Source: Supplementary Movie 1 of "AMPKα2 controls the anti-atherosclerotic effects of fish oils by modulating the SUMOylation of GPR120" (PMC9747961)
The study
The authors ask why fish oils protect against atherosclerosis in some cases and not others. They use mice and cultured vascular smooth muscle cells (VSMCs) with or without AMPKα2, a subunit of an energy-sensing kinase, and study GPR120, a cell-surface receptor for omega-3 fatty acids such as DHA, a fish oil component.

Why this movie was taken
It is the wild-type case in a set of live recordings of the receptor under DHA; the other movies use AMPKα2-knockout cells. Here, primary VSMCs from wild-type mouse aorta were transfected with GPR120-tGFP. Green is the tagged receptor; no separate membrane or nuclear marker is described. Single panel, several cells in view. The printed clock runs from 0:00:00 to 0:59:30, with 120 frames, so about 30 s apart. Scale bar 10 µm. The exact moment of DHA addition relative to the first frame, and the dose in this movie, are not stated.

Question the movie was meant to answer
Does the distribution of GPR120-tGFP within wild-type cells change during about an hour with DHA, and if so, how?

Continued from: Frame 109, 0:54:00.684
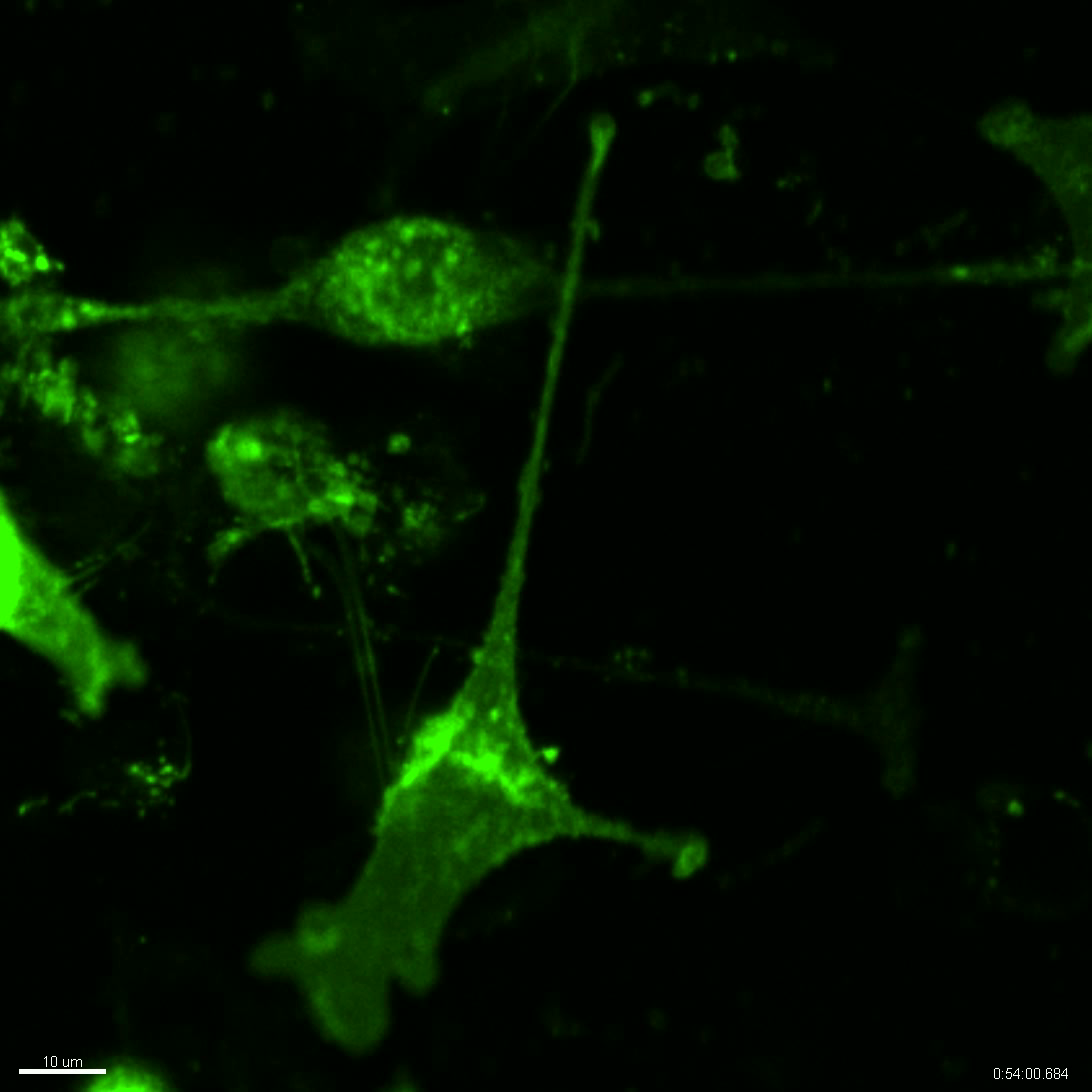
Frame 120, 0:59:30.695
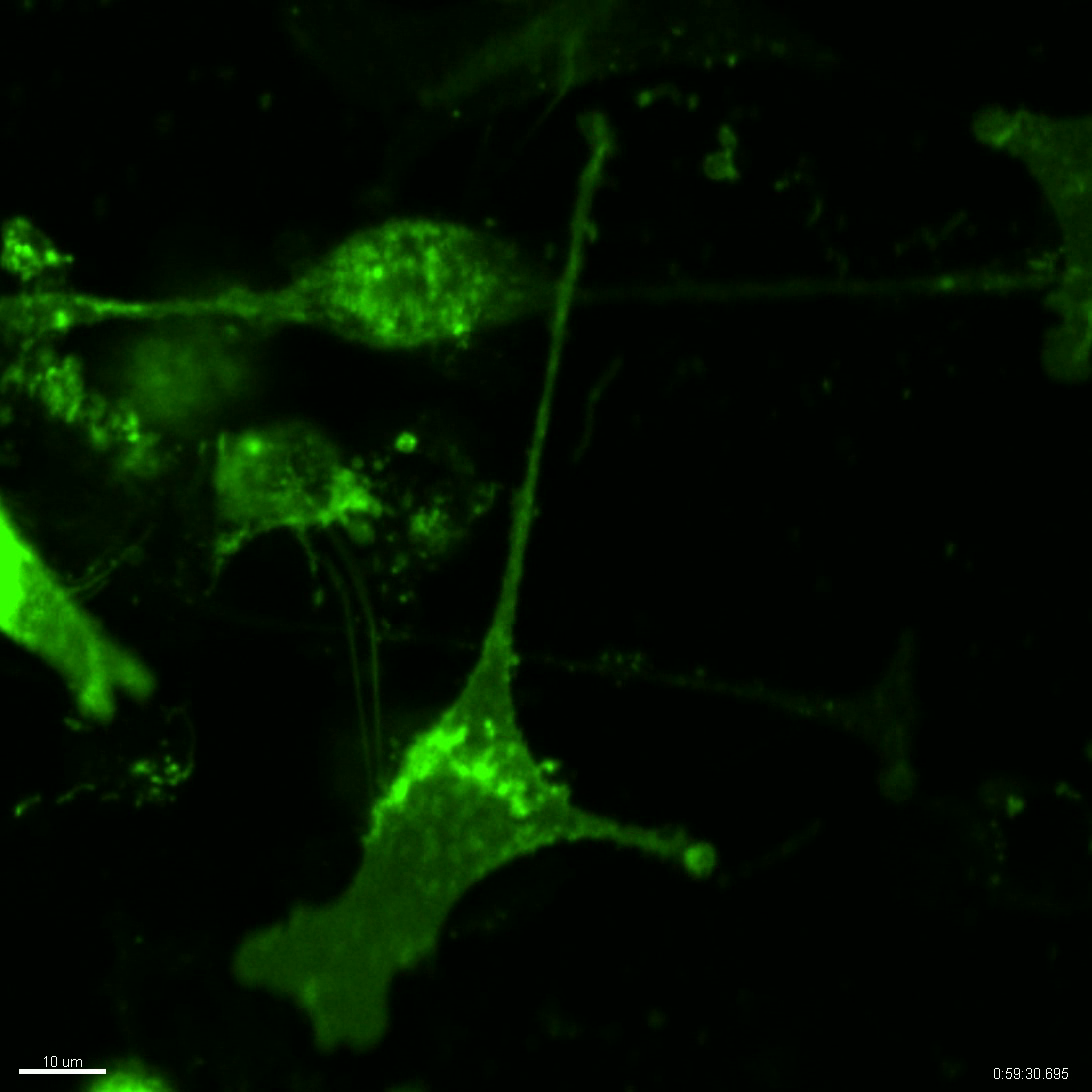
The central cell ends the hour with its internal GPR120 regrouped into separate clumps behind and beside the presumed nucleus. The narrow band breaks into irregular blobs while the flank clump stays dense and the body barely advances, so Golgi or endosome rearrangement now explains more than compression. Receptor still outlines the process and front. Across the hour, internal receptor has clearly been reorganised, but without a surface marker or a known DHA time, net internalisation cannot be established.

The front consolidates: its sideways lobe broadens by about 2 µm and the shrinking lobe is absorbed into a smoother edge. The side foot rounds into a knob, as does one arm of the dim neighbour's T-shaped end.

The spindle soma stays nearly in place, its receptor still in scattered puncta. The rounded cell's bright focus shrinks and one side straightens, probably under tension at its remaining attachments.

The gliding speck crosses the central cell's process and emerges on its opposite flank, still in line with the faint strand. It therefore did not dock there for good, which favours movement along the neighbour's process as it runs above or below this cell.

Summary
GPR120 cycles between the cell surface, where it can sense DHA, and internal membranes that make, store, recycle or degrade it. These wild-type cells keep receptor at their surface while reorganising the internal pool. By 3:30 the central cell has receptor-lined flanks and a coarse pool beside the presumed nucleus. Both main cells then loosen their pools. The upper spindle cell's breaks into puncta by about 8:30 and stays dispersed. The central cell's becomes granular, then repacks: its flank rims weaken and turn blobby by 23:00, a dense cap forms behind the nucleus by 28:00 and shortens from about 8 µm at 23:00 to under 5 µm at 46:30, then opens into clumps by 59:30.

Its body travels roughly 25–30 µm toward the broad end, probably by actomyosin contraction, which stretches the trailing process. The narrow tip creeps about 4–5 µm the other way between 3:30 and 59:30. The spindle soma advances until 22:30, recoils abruptly, then backs away slowly. The rounded cell loses a fibre attachment, withdraws its lobes, blebs, and ends beside a scatter of receptor-bearing puncta, so it looks stressed.

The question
The movie answers this partly. The distribution of internal GPR120-tGFP clearly changes: compare 3:30 with 39:00 and 59:30 in the central cell, and 3:30 with 39:00 in the spindle cell. Net internalisation is not shown. The loss of smooth flank rims by 23:00 and the later compact cap are compatible with endocytosis, but body flattening and membrane crowding during movement could produce both. The share of the central cell's signal in its juxtanuclear pool stays near a quarter to a third throughout, and the brightness of its front is almost constant from 15:30 to 59:30, as expected if bulk surface receptor is retained. Early focus change, overexpression, unknown DHA timing, no surface marker and no vehicle control prevent attribution to DHA. A knockout cell in the paper's Supplementary Movie 2 also keeps a dense granular pool for the hour while hardly travelling, so such a pool is not peculiar to wild type; matched, quantified comparison is needed to assess AMPKα2.

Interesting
First, the central cell regathers receptor-bearing membranes behind its nucleus as it moves, whereas the spindle cell's pool stays scattered. Migration state may set receptor trafficking as much as ligand does. I am confident of the patterns, not the cause. Golgi, Rab5, Rab7 and Rab11 markers, with and without DHA and on micropatterns that prevent migration, would test this.

Second, the spindle soma advances roughly 20 µm or more along its own axis in 22 minutes, then springs back about 8 µm in 90 seconds, as one leading strand is pulled in, and ends near where it started. Tension built by contraction and released by failure of a leading adhesion is likely; the movement is clear, the mechanism inferred. Traction-force imaging, an adhesion marker, and blebbistatin or local laser cutting of one process would test it.

Third, a receptor-bearing speck glides at about 1 µm per minute from around 20:00, reaches the central cell at 52–54 minutes and emerges on its far side, following a faint strand that ends at a dim neighbour's T-shaped tip. It is probably cargo in or on that neighbour's process, though a membrane fragment riding its surface remains possible. Membrane dye, faster 3D imaging and nocodazole would help distinguish them.

